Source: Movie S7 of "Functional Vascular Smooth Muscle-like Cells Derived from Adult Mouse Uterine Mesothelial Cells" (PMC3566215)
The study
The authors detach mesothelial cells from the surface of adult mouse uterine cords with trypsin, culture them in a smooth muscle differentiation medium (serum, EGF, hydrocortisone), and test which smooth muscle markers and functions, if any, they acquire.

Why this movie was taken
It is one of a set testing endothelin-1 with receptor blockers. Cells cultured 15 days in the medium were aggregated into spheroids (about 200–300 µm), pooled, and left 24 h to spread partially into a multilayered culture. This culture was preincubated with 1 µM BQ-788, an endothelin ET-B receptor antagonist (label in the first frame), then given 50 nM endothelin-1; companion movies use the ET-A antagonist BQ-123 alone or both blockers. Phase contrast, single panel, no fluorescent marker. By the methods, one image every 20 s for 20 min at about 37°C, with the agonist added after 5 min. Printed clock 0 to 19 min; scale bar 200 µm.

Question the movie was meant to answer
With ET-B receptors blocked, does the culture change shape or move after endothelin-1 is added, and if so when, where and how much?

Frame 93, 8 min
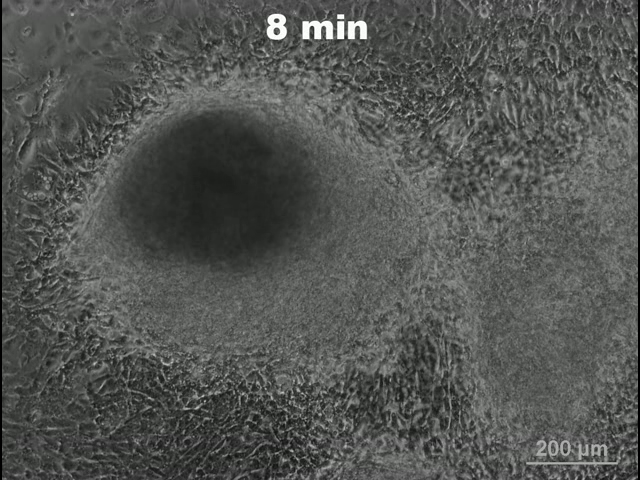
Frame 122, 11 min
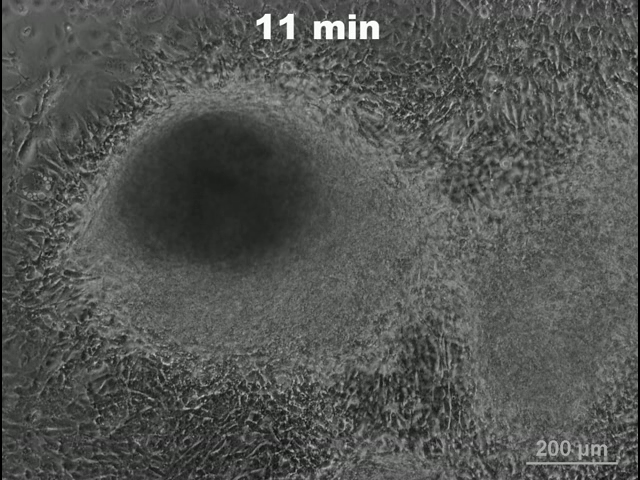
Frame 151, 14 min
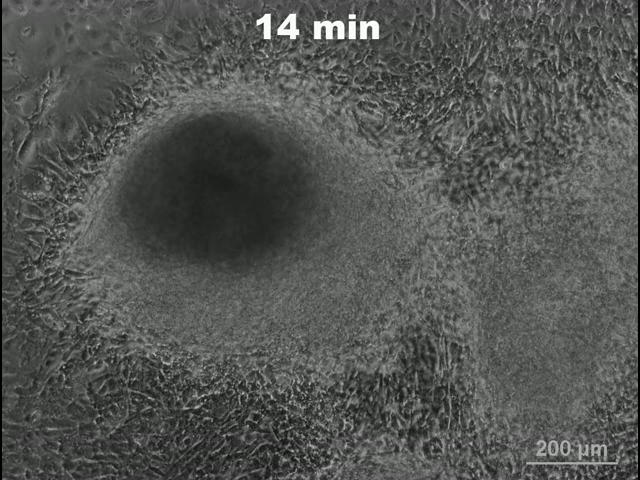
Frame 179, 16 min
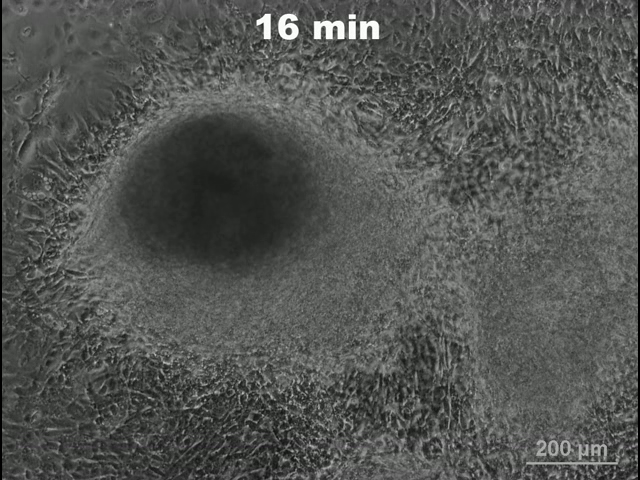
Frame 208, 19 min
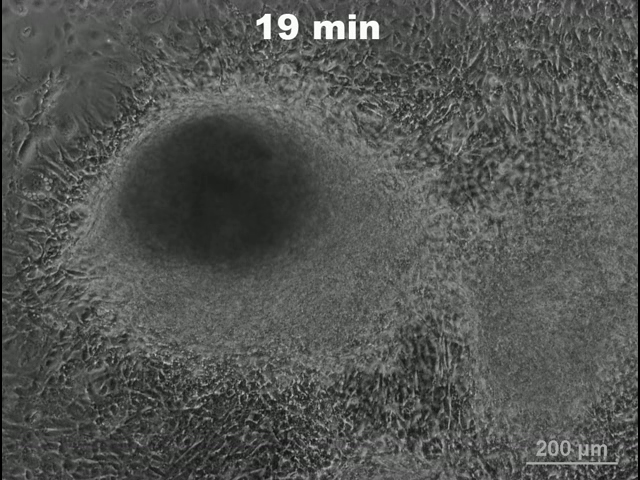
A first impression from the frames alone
The core is carried as a rigid block while the thinner layers on both sides shorten. Seen, by the notes: the core keeps about 440 by 350 µm and moves about 10 µm toward the broad apron, whose edge comes in only 2–4 µm, while the narrow-side fringe comes in about 18 µm. Inference: the narrow apron then shortens by roughly 8 µm and the broad one by roughly 12–14 µm, so both may contract. The one-sided movement may reflect where the sheet is anchored and not where force is made. Core cells may be less contractile, poorly reached by the peptide, or too stiff to deform.

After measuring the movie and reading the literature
Mound's rim contracts while its centre shortens less
After endothelin-1 with one receptor type blocked, the dark mound of cells keeps its outline and shifts about 8–10 µm, but it is not a rigid block: a ring at its rim and inner skirt shortens while its centre does not and, in 2 of 3 responding endothelin-1 movies, is slightly stretched.

What cannot be tested comes first: there is one culture per condition, and no height, force or myosin data, so the mechanism stays inferred.

In Movie S7 the dark mound moves after endothelin-1, and the movement is biological. The whole field drifts by 2–3 µm beforehand and then settles. Afterwards the core advances gradually about 8 µm, 10 µm at its middle, toward the broad skirt. Three left and lower fields move only 1–3 µm; the upper-right sheet also moves about 8 µm, so the response is wider than this one mound. The core's normalised outline stays within about 2%. So far the first reader is right.

'Rigid block' is not. Texture inside the core moves by different amounts, about 5 µm near the top and 12 µm lower down. Strain maps show a ring that loses 8–10% of its area at the core's edge and just outside, around a centre that dilates 2–4% within about two minutes. These opposite strains cancel over the whole core (-0.2±0.6%). Baseline scatter is about 1%, and the final dilation is between +0.6 and +5% by method, so the early figure is the safer one.

Both sides shorten, but with amounts nearly reversed. On the narrow side fringe and rim travel together (20 and 19 µm); about 15 µm of shortening lies inside the dark rim. The broad side loses 7–10 µm, mostly beside the core.

The ring contracts more than the core in 3 of 3 endothelin-1 movies with a free receptor; the centre is stretched on average in 2 of 3. With both receptors blocked nothing deforms beyond about 0.6% (1 of 1). With vasopressin the core contracts too, so the method sees core contraction. KCl also spares the centre partly, so the pattern is not special to endothelin-1.

I favour a contracting rim and inner skirt pulling on a centre that shortens less; unequal anchoring may turn that into a one-sided shift. The main rival is a height or optical change: brightness steps at addition and a second mound also dilates briefly. Slow peptide entry is untested, and density matching did not support it cleanly.

The paper scores contraction but gives no spatial analysis; its text says 'intermediate to strong', its table '+'. The nearest work opened, PMC9818396, shows attached muscle spheroids contracting toward an anchor point. What is left as new is the strain split within a mound: modest, and needing a confocal repeat.

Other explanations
1. Rigid passive core carried by the aprons, as first written (10%). For: outline within 2%, whole-ellipse area change nil. Against: displacement inside the core is non-uniform (about 13, 5, 10, 12, 7 µm top to bottom) and rim and centre have opposite strain.
2. Height change or optics (25%): the dome rises or flattens, or the meniscus changes the light, so the centre only seems to expand. For: early dilation and a 3% brightness step both come at addition, and the second mound also dilates +0.9% early before contracting to -1.3%. Against: the same addition gives no early dilation in S8 or S2, nor in S6, but S6's core is small (7 grid points). It would not explain the ring. No focus series exists to test it.
3. Contraction on the narrow side only (4%). Against: about 5% area loss on the broad side.
4. Stage drift (under 1%).
Open sub-question, why the centre shortens less: slow entry of peptide, less contractile cells, or a stiffer, thicker load. At matched optical density 0.28–0.4 final strains are S1 +0.4, S7 -2.7, S8 -4.5, vasopressin -6.1, KCl -2.9%: endothelin-1 movies overlap KCl, which came out against a clean penetration account.

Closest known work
Nearest: PMC9818396 (opened, passages). Same: attached VSMC spheroids, time-lapse, ET-1 and KCl contraction; structures move toward an 'anchor point' with little movement; area change quantified. Differs: soft collagen gel, aortic cells; no rim/centre strain split in the passages read. Left as new: the strain split inside a mound and the slight stretch of its centre, in 2 of 3 movies.
PMC11285874 (opened, passages): PIV of adherent aggregates, inward bulk flow with outward monolayer flow; migration, no agonist.
PMC4989902 (not opened, abstract): strain maps from phase-contrast movies of lung slices after drug; different tissue.
Source PMC3566215 (opened): contraction only.

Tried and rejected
Raw thresholds for core size: brightness steps down about 3% at addition; replaced by normalised outlines.
First frame as reference: field drift and poorly encoded core. Frames with labels over the core (1–10, 51–64) not used for core strain.
Upper-left rim boxes at frame 217: unreliable in direct matching (sd 10–16 µm); chained tracking used.
Checks gave no usable measurements.
Agonist penetration: optical-density matching came out against a clean split; two searches found no precedent.
Not run: the window/reference robustness test in the other movies (only S7 has it).
Corrected from my first draft: I had said distant fields move less than 2 µm; the upper-right sheet moves about 8 µm.

